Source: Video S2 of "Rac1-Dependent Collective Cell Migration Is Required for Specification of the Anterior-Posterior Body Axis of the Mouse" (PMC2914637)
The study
The authors use live imaging, fixed-embryo staining and conditional mutants to examine how AVE cells behave in intact mouse embryos, and test what the small GTPase Rac1 does in them. The AVE is a cluster of extra-embryonic cells within the visceral endoderm, the single-layered epithelium that surrounds the epiblast.

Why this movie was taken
It is one of the wild-type recordings of AVE cell behaviour. A wild-type embryo of about e5.6 was dissected and imaged in culture by confocal microscopy. Green is the Hex-GFP transgene, which marks AVE cells; some AVE cells may not express it, and other tissue is not labelled. There is a single panel. Each frame is an extended-focus image of 8 slices, 5 µm apart, aligned using the distal border of the embryo as reference. Proximal is probably up and distal down, as in the related figure. Frames are 10 min apart; the printed clock (h:min) runs from 0:00 to 5:40, although the caption says 5 h. No scale bar is visible.

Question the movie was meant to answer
How do the shape, position and arrangement of Hex-GFP cells in a wild-type embryo behave over time, if they change at all?

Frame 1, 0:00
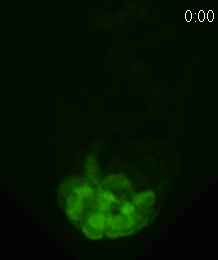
The AVE cells sit as a cap at what is probably the distal tip of the egg cylinder, within the visceral endoderm, the single-layered epithelium around the epiblast. From other work, AVE cells are induced distally at about e5.5 and then move proximally along one side, usually stopping near the epiblast–extra-embryonic ectoderm boundary. There they secrete Nodal and Wnt antagonists such as Cer1, Lefty1 and Dkk1, which restrict primitive streak formation to the opposite side, so their displacement helps set the anterior–posterior axis. The puzzle is how cells travel within an intact epithelium: by active crawling with protrusions, where Rac1-driven actin assembly would be expected to matter, or by being carried passively by growth or by pushing neighbours.

At this moment the Hex-GFP cells are still clustered distally, with no clear bulk shift up either side. Most look rounded or blocky, and their reporter levels differ. One dimmer, tapering extension reaches proximally from the cluster into territory without strong Hex-GFP. It may be a protrusion from a leading AVE cell, or a whole elongated cell; a single projected frame cannot decide. Dark gaps among the bright cells could be Hex-GFP-negative neighbours or weak expressers, and overlap in projection may hide borders. Whether the extension precedes movement is what later frames must test.

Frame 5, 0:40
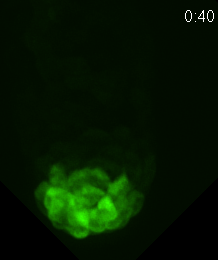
The AVE cells are changing shape while the cluster stays distal, with no sustained proximal advance yet. The long extension shortens and broadens into a blunt, two-cornered end by 0:20, and only a stub remains at 0:40. Such rapid remodelling fits a labile protrusion being withdrawn, though a whole elongated cell could also be shortening. So far, this extension has not been followed by bulk movement.

On the other flank, a blocky Hex-GFP cell becomes angular by 0:20–0:30 and tapers to a proximal point by 0:40. This suggests AVE cells extend and retract asynchronously, probably through local actin assembly and actomyosin contraction, possibly sampling the neighbouring visceral endoderm. Neither actin nor Rac1 activity is visible here.

The central gap also narrows as the surrounding cells change outline, but they remain grouped. The whole embryo, outline included, tilts by roughly 30° up to 0:30 and partly swings back by 0:40, so the rise of this second flank and its partial fall are not migration. The cells' changes in outline are too individual for tilt alone, and the brighter signal need not mean more Hex transcription.

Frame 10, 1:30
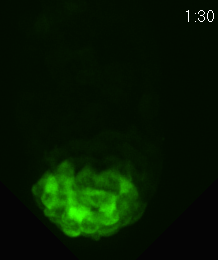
The AVE cells keep extending and withdrawing processes proximally, but the cluster has not yet clearly advanced. The pointed flank cell draws out a thin spike at 0:50, loses it by 1:00, and is compact from 1:10 onward. A faint filament also reaches beyond the cluster's proximal edge at 1:10 and is no longer evident at 1:20. Appearance and loss within one or two frames fit actin-based protrusions better than stretching by tissue growth, though thin processes could also slip between optical slices.

On the opposite flank, the stub left by the first extension persists as a broader, tapered cell end, so that withdrawal was incomplete. Beside it, signal draws out into a proximal–distal column between 1:10 and 1:30, perhaps one elongating cell or several aligning. Nearby cells change outline but stay packed together, as expected if epithelial contacts are maintained, although junctions are unlabelled. Protrusion alone is evidently not yet producing net migration; perhaps stable anchorage or a consistent direction is missing.

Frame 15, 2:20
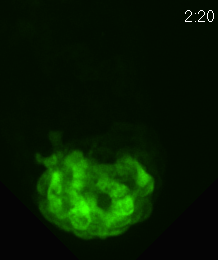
The AVE cells on the flank that bore the first extension now send out sustained protrusions, and the cluster's edge there is the first to move away from the distal tip, between 1:40 and 2:00. A faint process at 1:40 sharpens by 1:50 and is branched by 2:00. By 2:20 a dim, blunt-ended process reaches well beyond the cluster, beside a knobby arm pointing sideways. Unlike the earlier spikes, protrusive activity here lasts about 40 min, though its shape keeps changing. Stronger actin assembly or better anchorage on this side could explain this, and it may be the future anterior, but neither is shown.

The opposite flank still probes: a thin spike at 2:10 is largely gone by 2:20 as its cell tapers. Its edge lags until 2:00, then rises abruptly at 2:10 as the whole cluster shifts and broadens. So sudden a step is probably mostly the embryo reorienting. Because the frames are aligned on the distal border, that border's steadiness does not show that distal cells stay put.

Inside the cluster, the central gap nearly closes by 2:00, then reopens and rounds up to about cell size. It probably holds a Hex-GFP-negative or weak cell, whose neighbours shift around it, rather than a break in the epithelium; the abrupt change at 2:10 may partly reflect the same reorientation.

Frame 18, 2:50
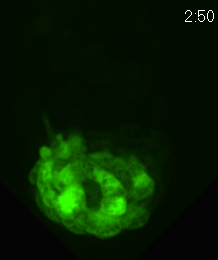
The AVE cells on the more protrusive flank now begin to shift proximally, following a process that keeps pointing the same way. Its blunt end sharpens by 2:30, widens at the base and lengthens by 2:40, and by 2:50 is a thin thread reaching still farther. The cell edge behind it advances too, while the opposite flank hardly moves. Protrusion before advance fits active crawling, probably with actin assembly at the front, though embryo tilt adds to the difference between the flanks and one process cannot prove traction. The sideways arm shortens progressively into a rounded knob at the proximal end of its cell; it could be withdrawing or turning proximally, and a bleb or cell fragment is possible.

Within the cluster, the central gap lengthens steadily along the proximal–distal axis. Its probable Hex-GFP-negative or weak cell may be stretched as neighbours move, or may have been joined by another. The adjacent column breaks up, leaving a compact, bright cell or overlapping cells; rounding is possible, but division is not shown.

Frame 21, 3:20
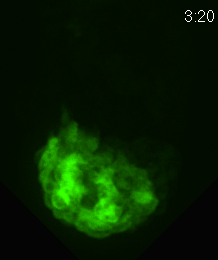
The AVE cells on the protrusive flank hold their proximal position until 3:10, then appear to jump forward at 3:20, mostly because the embryo tilts. The opposite flank drops in that same frame and the embryo's outline leans, as tilt predicts; allowing for it leaves little net advance of the front over this interval. Shape changes within the flank are not explained so easily. The long thread persists at 3:00, fades by 3:10 and is a shorter, broader process at 3:20, above a cell that now extends a blunt proximal lobe. The former sideways knob becomes the tapered proximal end of an elongated cell by 3:20, so that arm was probably redirected rather than lost.

Behind this front, the compact bright signal draws out into a proximal–distal column, probably cells elongating or aligning, while the central gap narrows and becomes irregular. Cells remain grouped as neighbours rearrange, as expected in an intact epithelium. The leading flank may therefore be reorganising its cells and protrusions between steps of advance.

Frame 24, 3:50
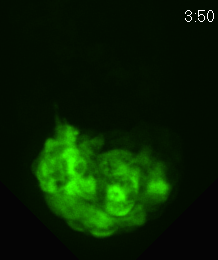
The AVE cells on the protrusive flank keep probing proximally, and their slow advance probably continues. The blunt lobe sharpens into a tapered tip at 3:30 and a narrow process ending in a thin thread at 3:40; by 3:50 the thread remains above a broadened cell body. That body lies about level with its 3:20 position, but the embryo has meanwhile swung back by roughly 10°, which would have lowered this flank. Compared with 3:10, when the tilt was similar, the front lies about a tenth farther from the distal tip. The apparent standstill is therefore not good evidence that the body stalled behind its protrusion. The neighbouring cell's lobe becomes forked at 3:40, then fades.

The opposite flank also sends up small, dim points; the outward and proximal shift of its bright cell is probably largely the tilt reversing.

Between the flanks, AVE cells regroup: the central gap narrows to a slit, and by 3:50 dim lanes separate a rounded central group from both sides. Hex-GFP-negative or weak cells probably occupy these lanes, keeping the epithelium continuous. A compact, bright, ring-like cell appears centrally; its dark centre could be a vacuole, and reorientation may sharpen this abrupt change.

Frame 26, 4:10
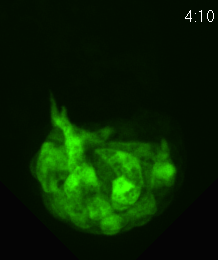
The leading AVE cell elongates proximally, its body now narrowing into the process. Its thin thread thickens at 4:00 above a tapered body, and by 4:10 the cell is a slender column with a forked front reaching farther than before. The neighbouring shoulder cell stays nearly level, and the slight embryo tilt in these frames would lower this flank, so tilt cannot explain the gain. Thread first, then cytoplasm filling in behind, fits a protrusion stabilising, probably through branched actin assembly, while the rear lags. The fork may be competing tips, or two overlapping cells.

A dimmer arm at its side extends toward the midline, so protrusion is not strictly proximal. The opposite flank's bright cell also shifts proximally and raises a short spike by 4:10; its movement may partly be tilt.

Among the central cells, outlines become more angular or crescent-shaped, and several small dark spots support the vacuole reading, as visceral endoderm is typically rich in apical vacuoles and lysosomes [PMC6629654]. Distal cells look rounder and more distinct, but remain grouped.

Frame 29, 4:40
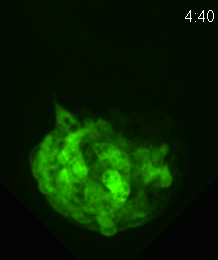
The leading AVE column resolves into two cells in tandem, so the second reading of the 4:10 fork, two overlapping cells, now looks likelier. By 4:20 the fork has shortened to a blunt knob with a faint thread, and the column behind it thins. By 4:30 a compact front piece is distinct, and at 4:40 it is a broad, triangular cell with vacuole-like holes and a new fine thread. Its tip reaches no farther than at 4:10, but its body now fills where the narrow prongs were, fitting a cell body catching up with its protrusion. The follower tapers toward the midline, where dimmer cells also edge proximally.

Centrally, the bright cell rounds up by 4:30, then appears two-lobed. Division is possible, but the brightest zone lies where the lobes meet, so two overlapping cells sliding apart are at least as likely.

The opposite flank's spike thickens into a blunt arm by 4:40 without clear cell advance, so protrusive activity persists on both sides.

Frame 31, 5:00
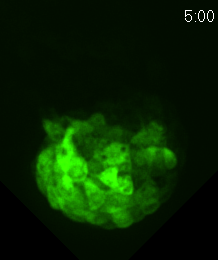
The leading AVE cell loses its thread by 4:50 and shortens into a smaller, ragged-fronted cell by 5:00, so its protrusion is being taken in. Its apparent drop toward the distal tip is mostly not retreat: the whole cluster swings by about 10° between 4:40 and 4:50 and a little more by 5:00. This lowers the leading flank, lifts the opposite one and carries the distal cells toward that opposite flank. Allowing for this, the front stays close to where it was, so whether the last forward step was lost is undecided.

Rotation cannot account for the shape changes, however. The follower's body draws into a strong, tapered process with cytoplasm well into it, beside a rounded cell. On the opposite flank, the blunt arm is thin at 4:50, then gives way to a broad, dim cell front, so that side stays active too.

Centrally, the two lobes blur together at 4:50, then part into a bright triangular cell and a dimmer, ring-like one. Their unequal shape and brightness favour two neighbours sliding past each other over a division. Surrounding AVE cells become angular but stay grouped, so they remodel their shapes without scattering.

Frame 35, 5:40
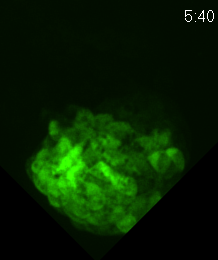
The AVE cells end the movie still remodelling, with protrusions now pointing sideways as well as proximally. The follower's process is a short spike at 5:10 and breaks into blunt lobes by 5:20. At 5:30 one lobe points obliquely toward the midline, and by 5:40 the bright cell, or overlapping pair, lies along that slant, so the process seems to have been redirected rather than used for further proximal advance. The leading cell shrinks to a small knob, through retraction or by turning edge-on.

A thin link joins the follower's group to the central bright cell at 5:10, broadens, and is a fine strand by 5:40, perhaps a lateral protrusion. The central cell meanwhile stretches into an oblique bar, favouring shape change over division.

Dimmer midline cells spread slightly proximally, leaving a scalloped, fairly level front without long threads. In other embryos, AVE cells stop at the epiblast–extra-embryonic ectoderm border and move laterally with few or no protrusions [PMC3274502]; these cells may be nearing it, but the border is unmarked here. Overall, these wild-type cells repeatedly protrude, change shape and rearrange while staying grouped. Their front ends about 1.6–1.7 times as far from the distal tip as at 1:30, when the embryo's tilt was similar. The distal part of the embryo itself also looks about a quarter wider than at 1:30, so growth, flattening or turning may share in this spread, and Rac1's role is untested here.

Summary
AVE cells form part of the visceral endoderm epithelium. From other work, they move proximally on one side, where their Nodal and Wnt antagonists help set the anterior–posterior axis. Here Hex-GFP cells start as a compact distal cap (0:00). Until about 1:30 they extend and withdraw processes with no net advance. From 1:40 one flank protrudes more persistently and its edge leads; it advances to 2:50, holds to 3:10, and advances again by 3:50, although embryo tilt exaggerates the step at 3:20. A leading cell then elongates and its body fills the space behind its tip (4:10–4:40). It loses its thread by 5:00, when the embryo tilts again, and later processes turn sideways behind a fairly level front. Neighbours rearrange throughout, probably with epithelial contacts kept. At similar embryo tilt, the labelled territory reaches about 1.6–1.7 times as far from the distal border at 5:40 as at 1:30, on both flanks. Distal cells remain labelled, so this is spreading rather than wholesale displacement. The distal embryo also broadens by about a third from 0:00, so growth, flattening or turning probably contributes; actin-driven crawling is plausible but unproven.

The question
The movie answers it partly. Shape change is clear: AVE cells repeatedly become pointed, columnar, triangular or rounded, and extend processes that change within 10–20 min (0:00–0:40, 2:20–3:20, 4:10–5:00). Arrangement also changes, as gaps close and reopen and central cells regroup (2:00–2:20, 3:50, 5:00–5:40), while the cells remain broadly grouped, though a dim lane partly separates the opposite flank by 4:40. Position changes too: the front moves proximally between 1:40 and about 4:40, led by the protrusive flank, and little afterwards. The embryo tilts abruptly, by about 10° or more (0:10–0:40, 3:20, 4:50), so single-frame jumps are unreliable, whereas the advance between frames of similar tilt is not. Definite one-sided migration, neighbour exchange and any role for Rac1 are not established here; from other work, AVE projections arise basally, mostly point in the direction of migration, and loss of Rac1 arrests migration [PMC4216468].

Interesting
1. Protrusion does not by itself move the cells: processes come and go for about 90 min with no net advance (0:00–1:30), whereas later a body fills in behind its tip (4:10–4:40). Anchorage or release from neighbours may limit movement. Fairly sure of the sequence, less of the cause. Image membrane, F-actin and junctions together in mosaically labelled cells.

2. Both flanks protrude, one leads in mid-movie, and processes are redirected (the knob by 3:20, the oblique arm by 5:30). Direction may come from selective stabilisation of protrusions rather than their initiation on one side. Fairly sure of the bilateral activity, less of the mechanism, since both flanks end similarly far from the distal tip. Track protrusion lifetimes in 3D against later anterior markers, and perturb Rac1 locally.

3. The labelled territory enlarges to about 2.4 times its projected area, and late on dimmer cells appear proximally and at the midline (4:40–5:40), while long threads disappear. Cells could be flattening, dividing, intercalating, switching on Hex-GFP, rotating into view, or spreading laterally on nearing the extra-embryonic border. Confident of the enlargement, unsure of its cause. Combine a ubiquitous nuclear label for lineage tracking with a membrane marker, a border marker and rotation-corrected volumes.

